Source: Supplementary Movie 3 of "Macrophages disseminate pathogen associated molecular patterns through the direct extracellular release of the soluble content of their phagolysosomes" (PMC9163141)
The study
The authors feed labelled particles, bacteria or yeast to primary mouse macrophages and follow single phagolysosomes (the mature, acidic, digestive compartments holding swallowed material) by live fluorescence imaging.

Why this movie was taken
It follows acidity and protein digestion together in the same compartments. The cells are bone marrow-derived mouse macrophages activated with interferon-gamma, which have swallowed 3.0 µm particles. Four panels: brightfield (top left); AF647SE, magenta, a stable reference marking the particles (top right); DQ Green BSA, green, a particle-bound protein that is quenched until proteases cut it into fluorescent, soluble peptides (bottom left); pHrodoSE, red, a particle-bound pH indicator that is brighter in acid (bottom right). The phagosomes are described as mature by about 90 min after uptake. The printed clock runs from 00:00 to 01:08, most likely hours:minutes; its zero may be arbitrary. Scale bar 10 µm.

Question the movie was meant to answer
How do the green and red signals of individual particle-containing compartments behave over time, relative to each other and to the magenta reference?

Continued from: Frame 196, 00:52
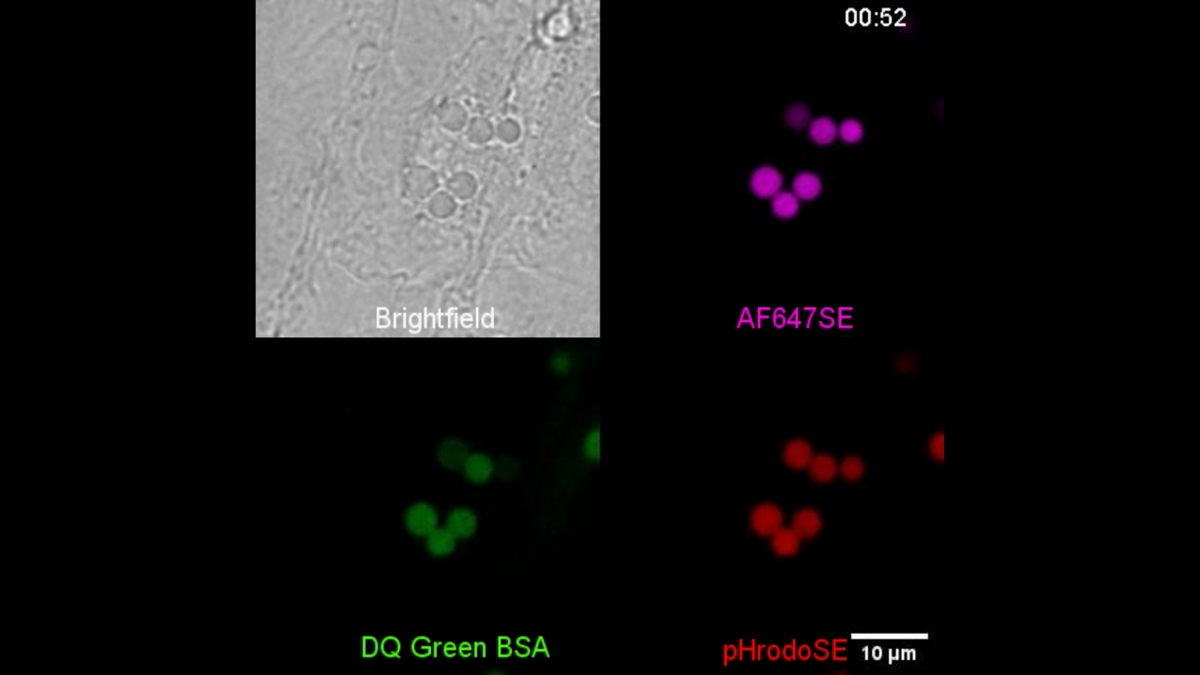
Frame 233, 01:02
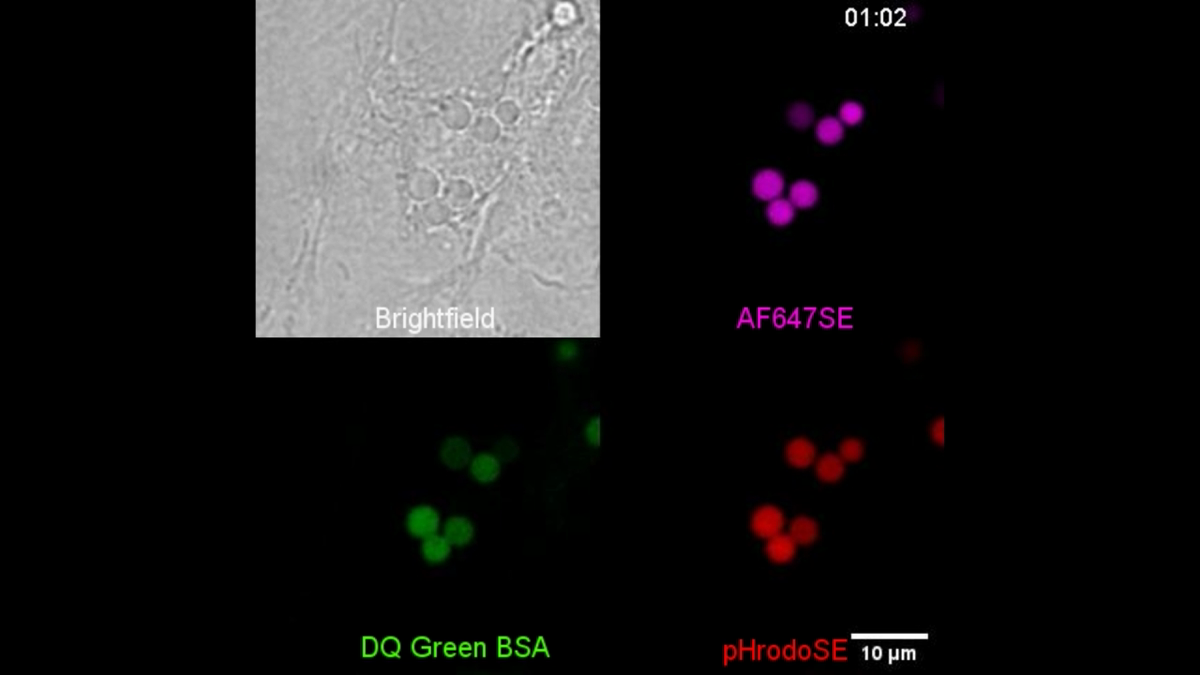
Two of the drained phagolysosomes now rebuild their acidity, so the cluster no longer behaves uniformly. The large compartment and the third member brighten steadily in pHrodo from about 00:52, reaching by 01:02 roughly nine tenths of their levels before emptying. AF647 holds in both, which argues against a focus change. Probably their membranes have closed and the V-ATPase is pumping acid back in. DQ BSA follows later and more weakly, rising by about a quarter in the large compartment and a tenth in the third by 01:02. That order fits acid-activated proteases resuming work in a closed lumen that retains peptides.

The cluster member nearest the pair does not join them. It brightens modestly up to 01:00 and then falls back by 01:02, with AF647 unchanged and DQ flat, as if it began to reacidify and opened once more.

The smaller AF647-bright particle swings around its neighbour in the pair, and a membrane fold forms beside the cluster, so the macrophage is still remodelling and could be straining nearby compartments.

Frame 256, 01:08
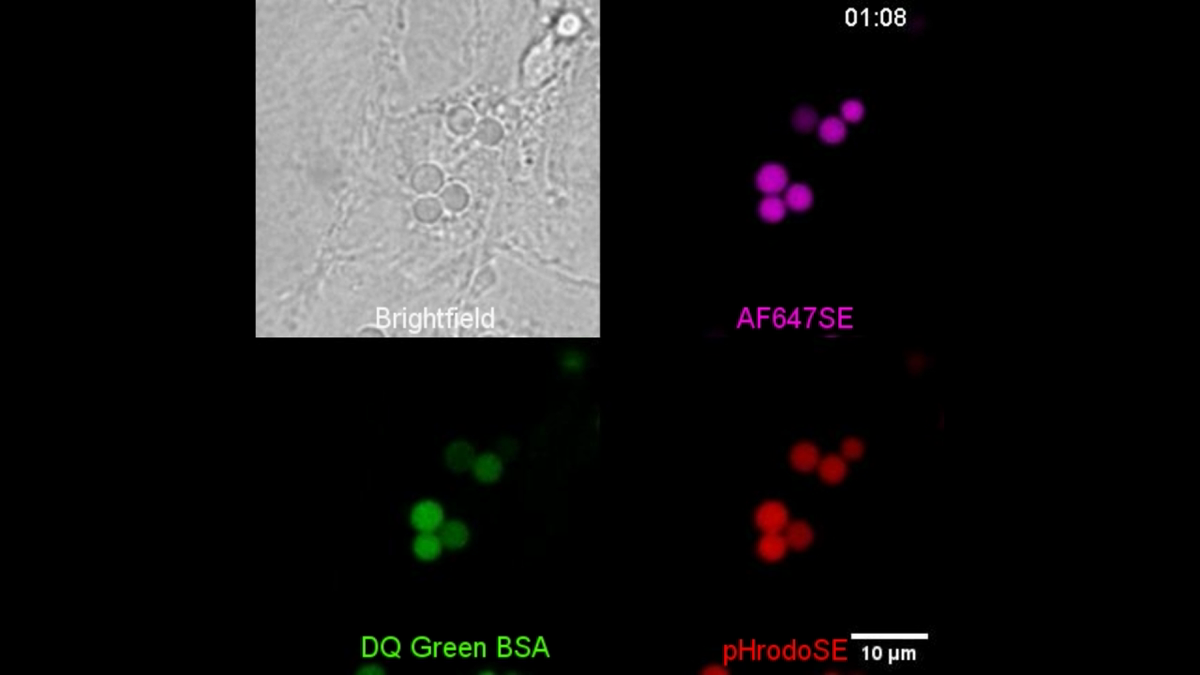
The large compartment and the third cluster member go on refilling to the end of the movie. Their DQ BSA climbs by a further quarter between 01:02 and 01:08, while pHrodo stays high, close to its level before they emptied, and AF647 holds. Closed membranes, continued proton pumping and fresh proteolysis whose peptides are retained would explain this; delivery of new proteases by lysosome fusion may help. Their DQ signal is still well below its original brightness, as expected if much of the bead's substrate was already cut or the refilling has only just begun.

The member nearest the pair stays dim for pHrodo, and its DQ is flat rather than falling, so the widening gap comes from its neighbours' recovery. It may still be open, or not yet re-equipped to pump protons.

The third member swings around the large one and the cluster tightens, while the nearby membrane fold thins. The macrophage is still remodelling long after the losses, so they have not caused obvious cell collapse within the recording.

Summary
Macrophage phagolysosomes acidify with the V-ATPase while proteases cut their cargo; soluble peptides should stay inside until the compartment opens or exchanges contents. At 00:00 four compartments held strong DQ BSA and pHrodo signals. Each then lost most of its DQ signal separately: the cluster member nearest the pair between 00:08 and 00:10, the pair member between 00:18 and 00:20, the smaller cluster member between 00:22 and 00:26, and the large one between 00:26 and 00:30. pHrodo dimmed by about 30 percent at the same steps, while the particles and their AF647 remained. From about 00:52 the large and smaller cluster members regained most of their pHrodo, and DQ then climbed until the end. The first to empty brightened in pHrodo twice, and lost it again by 00:36 and by 01:02.

Brief fusion with the plasma membrane, emptying the lumen outside and then resealing, fits the sudden loss, retained particle, returning acidity and active cell best. This movie alone does not show the route, but no cytosolic DQ haze rises when compartments empty. A companion movie of the same study supports it: a substrate that cannot cross membranes lights up on an enzyme-bearing particle for a few minutes and then clears. In fibroblasts, lysosomes often release only part of their content through a fusion pore that closes again (PMC439782).

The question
The movie answers this clearly for the pattern and partly for its cause. DQ BSA falls stepwise, usually within one two-minute interval; pHrodo falls at the same step, less deeply, while AF647 only fades slowly, by about a fifth, as bleaching would. Acidity and soluble digestion products are thus lost together, but they return separately: acidity first, new peptides later and only in part. Compare 00:08 with 00:10, 00:18 with 00:20, 00:22 to 00:26, and 00:26 to 00:30; then 00:52 with 01:08 for recovery. Still-bright neighbours argue against bleaching or defocus. DQ is at the display maximum before each loss, so the true drop is larger than it looks and small early losses are hidden; pHrodo is uncalibrated.

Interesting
1. All four DQ-bright compartments emptied within about 22 minutes, one at a time. A shared cell state may prime them, with local triggers. The sequence is clear; the cause is a guess. Test with event statistics across many cells, calcium imaging, and a cytosolic galectin-3 reporter for rupture alongside a membrane-impermeant extracellular dye for fusion pores.

2. The first compartment to empty seems to reacidify and lose acid repeatedly, whereas two others recovered and began digesting again. It may open repeatedly; in the companion movie one location lights up twice within about 20 minutes. Moderately sure of the difference, less of the cause. Test with ratiometric pH imaging at seconds resolution, V-ATPase inhibition, and a membrane-impermeant dye in the medium.

3. The small cluster member regained DQ for one time point, at 00:28, just as the adjoining large compartment began to empty. Focus does not explain it; content transfer between neighbours might. It is one event in one frame. Test with faster imaging and differently labelled particles in the same cell.

4. The DQ-poor partner may have emptied before filming. Relative to AF647 its DQ matches that of the drained compartments, and its pHrodo dips around 00:10; its weak AF647 still makes uneven labelling a real alternative. Test by filming from uptake with uniformly labelled particles.

